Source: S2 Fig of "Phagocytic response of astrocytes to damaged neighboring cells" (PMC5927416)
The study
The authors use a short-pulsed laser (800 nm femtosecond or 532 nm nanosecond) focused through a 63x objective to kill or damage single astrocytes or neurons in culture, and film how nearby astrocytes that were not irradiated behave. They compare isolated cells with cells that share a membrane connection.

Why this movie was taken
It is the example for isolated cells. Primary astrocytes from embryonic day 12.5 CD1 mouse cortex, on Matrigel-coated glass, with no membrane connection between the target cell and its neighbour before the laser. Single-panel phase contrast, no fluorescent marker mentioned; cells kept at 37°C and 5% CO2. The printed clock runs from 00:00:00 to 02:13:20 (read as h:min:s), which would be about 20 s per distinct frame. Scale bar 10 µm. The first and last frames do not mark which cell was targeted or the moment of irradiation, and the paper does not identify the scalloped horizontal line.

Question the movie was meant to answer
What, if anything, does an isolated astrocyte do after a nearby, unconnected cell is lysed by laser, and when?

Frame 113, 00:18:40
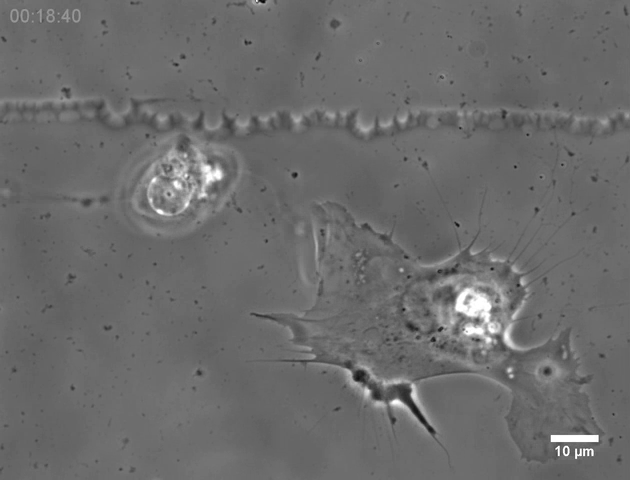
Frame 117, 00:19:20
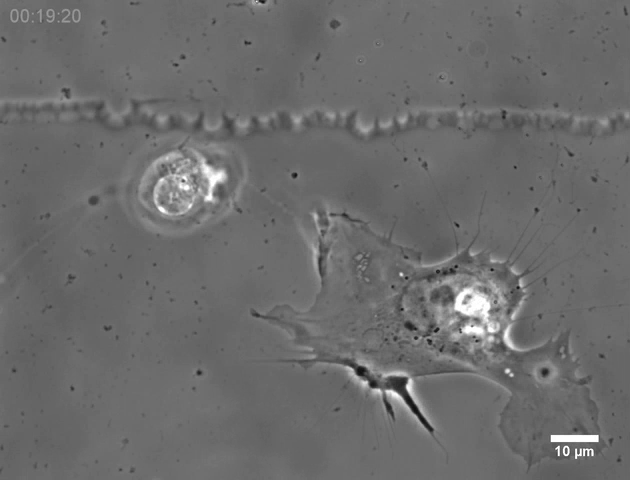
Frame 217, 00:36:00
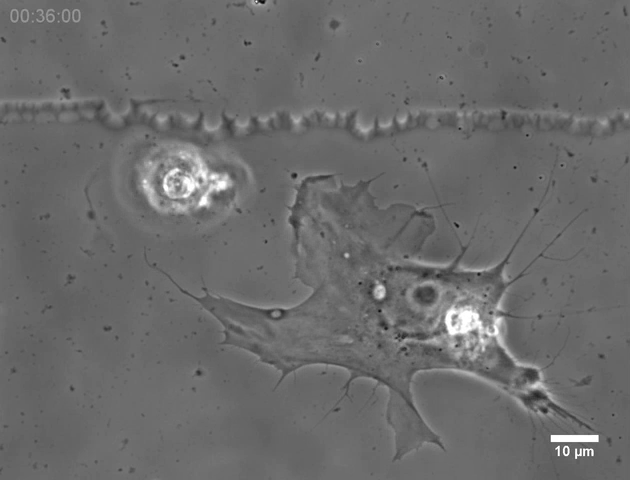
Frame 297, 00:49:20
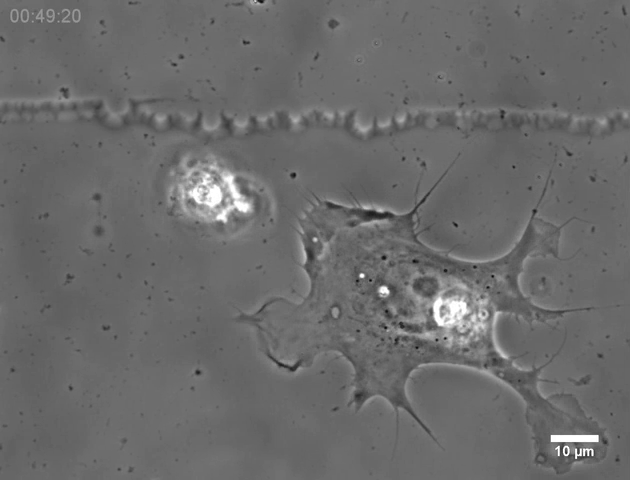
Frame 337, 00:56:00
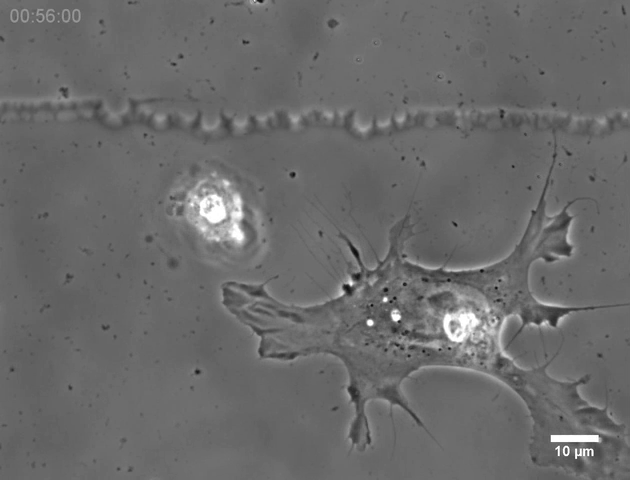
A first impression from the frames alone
Protrusion seems to swing in antiphase between two poles, with a cycle of roughly 25-35 min. Frames: the facing side is broad around 00:38, 01:04, 01:38 and 02:02. The opposite pole is broad around 00:20, 00:54 and 01:24, with a weaker re-extension near 01:47. When one pole is spread, the other is usually folded or collapsed (compare frames 138, 217, 321, 389, 503, 587, 732). The notes call these turns spontaneous cycling and do not look for a rhythm. Established: cell fronts can compete through membrane tension, limited actin regulators and Rho/Rac antagonism. Inference: a two-pole relaxation oscillator could sweep the space around the cell until a lobe meets the damaged neighbour, with no directed attraction. If so, contact at 66-72 min would partly reflect the number of sweeps. The peak times are approximate readings from sampled frames, and side lobes complicate the pattern.

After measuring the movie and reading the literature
One astrocyte's two ends take turns spreading
In one filmed astrocyte whose neighbour had been killed by a laser, a thin sheet spread towards the dying cell and then away from it in turn, about every 29 minutes for three to four rounds, with no uninjured cell filmed to show whether the injury matters.

One astrocyte beside a laser-killed neighbour did not simply advance. It spread a lamella toward the dying cell, folded it, spread at the far end, and repeated. This is 1 of 1 isolated cell, about 3.5 cycles; no uninjured control, second cell or inhibitor exists in these movies, so cause and generality are untested.

After correcting the stage move, using only the field visible throughout and masking the damaged cell, the facing lamella peaks at 36, 67, 93 and 125 min and the far one at 24, 52, 84 and 112 min, at intervals of 26-32 min. The two areas are anticorrelated (r = -0.67, p = 0.006; both halves about -0.6), and fixed or drifting reference centres give -0.70 to -0.76 on the lab axis. Near-constant cell area would itself give some anticorrelation: simulated independent lobes sharing area give about -0.32, reach the observed value in 0.5-5.4% of runs, and match the regularity in under 1%.

Several measurements go the other way. Narrow sectors give p = 0.105, and a first pass with cruder masking gave p = 0.09 and no facing periodicity. Strict alternation occurs in 8-19% of null runs. The third facing peak is weak and shifts to 101 min with a fixed centre; side lobes at 73 and 101 min keep their own timing; the perpendicular axis is not antiphase. The axis was picked after viewing, and test power is 27-55%. S1, the only other movie measured, shows no clear alternation.

The reader's "no directed attraction" is not supported: facing area rose from 396 to 1003 um2 after the laser while the former front fell from 1375 to 333, the turn Fig 2's legend describes. Contact was earlier than the reader said: apparent touch at about 42-44 min, release by 48, again near 67, release by 70. The corpse is displaced toward the responder by 78 min while the facing lamella is collapsed, which suggests a retained tether (inference) and weakens the sweep-number idea; wrapping begins about 86 min. The paper notes un-coupling and reattachment in S2; no rhythm was found in passages read.

The behaviour is of a known kind: melanoma cells alternate opposite lamellipodia, modelled as a Rac/Rho relaxation oscillator (PMC5436877). What remains new is one astrocyte beside a corpse with a cycle of about 29 min. I favour competing, self-tiring lobes on top of a cue (0.5); an autonomous two-pole oscillator gets 0.25.

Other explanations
1. Independent transient lobes, each living 20-35 min, limited only by total area. For: SW lobe at 73 and 101 min, PC1 46%, n = 1, alternation alone common in this null (8-19%). Against: observed r in 0.5-5.4% and regularity in under 1% of runs. Probability 0.3.
2. Contact-triggered retraction: touching the corpse collapses the facing lamella. For: folding follows apparent contact at about 44 and 67 min. Against: the far pole had already peaked at 24 min, before contact, and SW and SE lobes fold without touching anything. Probability 0.15 as main driver.
3. Chemotactic pulses from the dying cell. Not testable here; does not explain far-pole lobes. Probability 0.03.
4. Drift, cropping or moving centre. Against: common field and fixed or linear centres keep r at -0.67 to -0.76. Probability 0.02.

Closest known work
Nearest, opened by keyword: PMC5436877, a model of melanoma cells on fibronectin post arrays in which opposite lamellipodia oscillate out of phase through a Rac/Rho relaxation oscillator with shared pools and ECM feedback. Same: the behaviour and the mechanism proposed. Different: melanoma, aligned topography, no injured neighbour; no period in minutes found in the passages read. Left as new: one astrocyte beside a corpse, with a cycle of about 29 min. The experimental paper it cites (Park et al. 2017) was not found.
PMC3914813 (opened by keyword): excitable transient lamellipodia; cycles about 10-12 min, simulated about 18 min with myosin inhibited; shorter and single-edge.
PMC10014943 (opened by keyword): Rac-Rho-paxillin relaxation and mixed-mode oscillations in CHO-K1 cells.
PMC4900667, PMC7380942 (listing only): tension inhibiting second fronts; Rho/Rac protrusion oscillations.
No astrocyte case in the listings of checks.

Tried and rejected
First sector analysis (r -0.49, p 0.09) included corpse fringe and cropped corner; superseded by the common-field version, but reported because it is weaker. A check returned nothing and was rerun in cheaper form. Hemisphere correlations rejected as evidence: area conservation makes them negative. AR1 spectral p values (facing 0.014, opposite <0.001, +90 0.004, -90 0.30) not relied on because smoothing makes that null too easy. Strict alternation rejected as evidence on its own (8-19% in the null). S1 rejected as a replicate: outline includes the scalloped line and is cut at the debris. Median background was unsuitable because the cell stays in place.

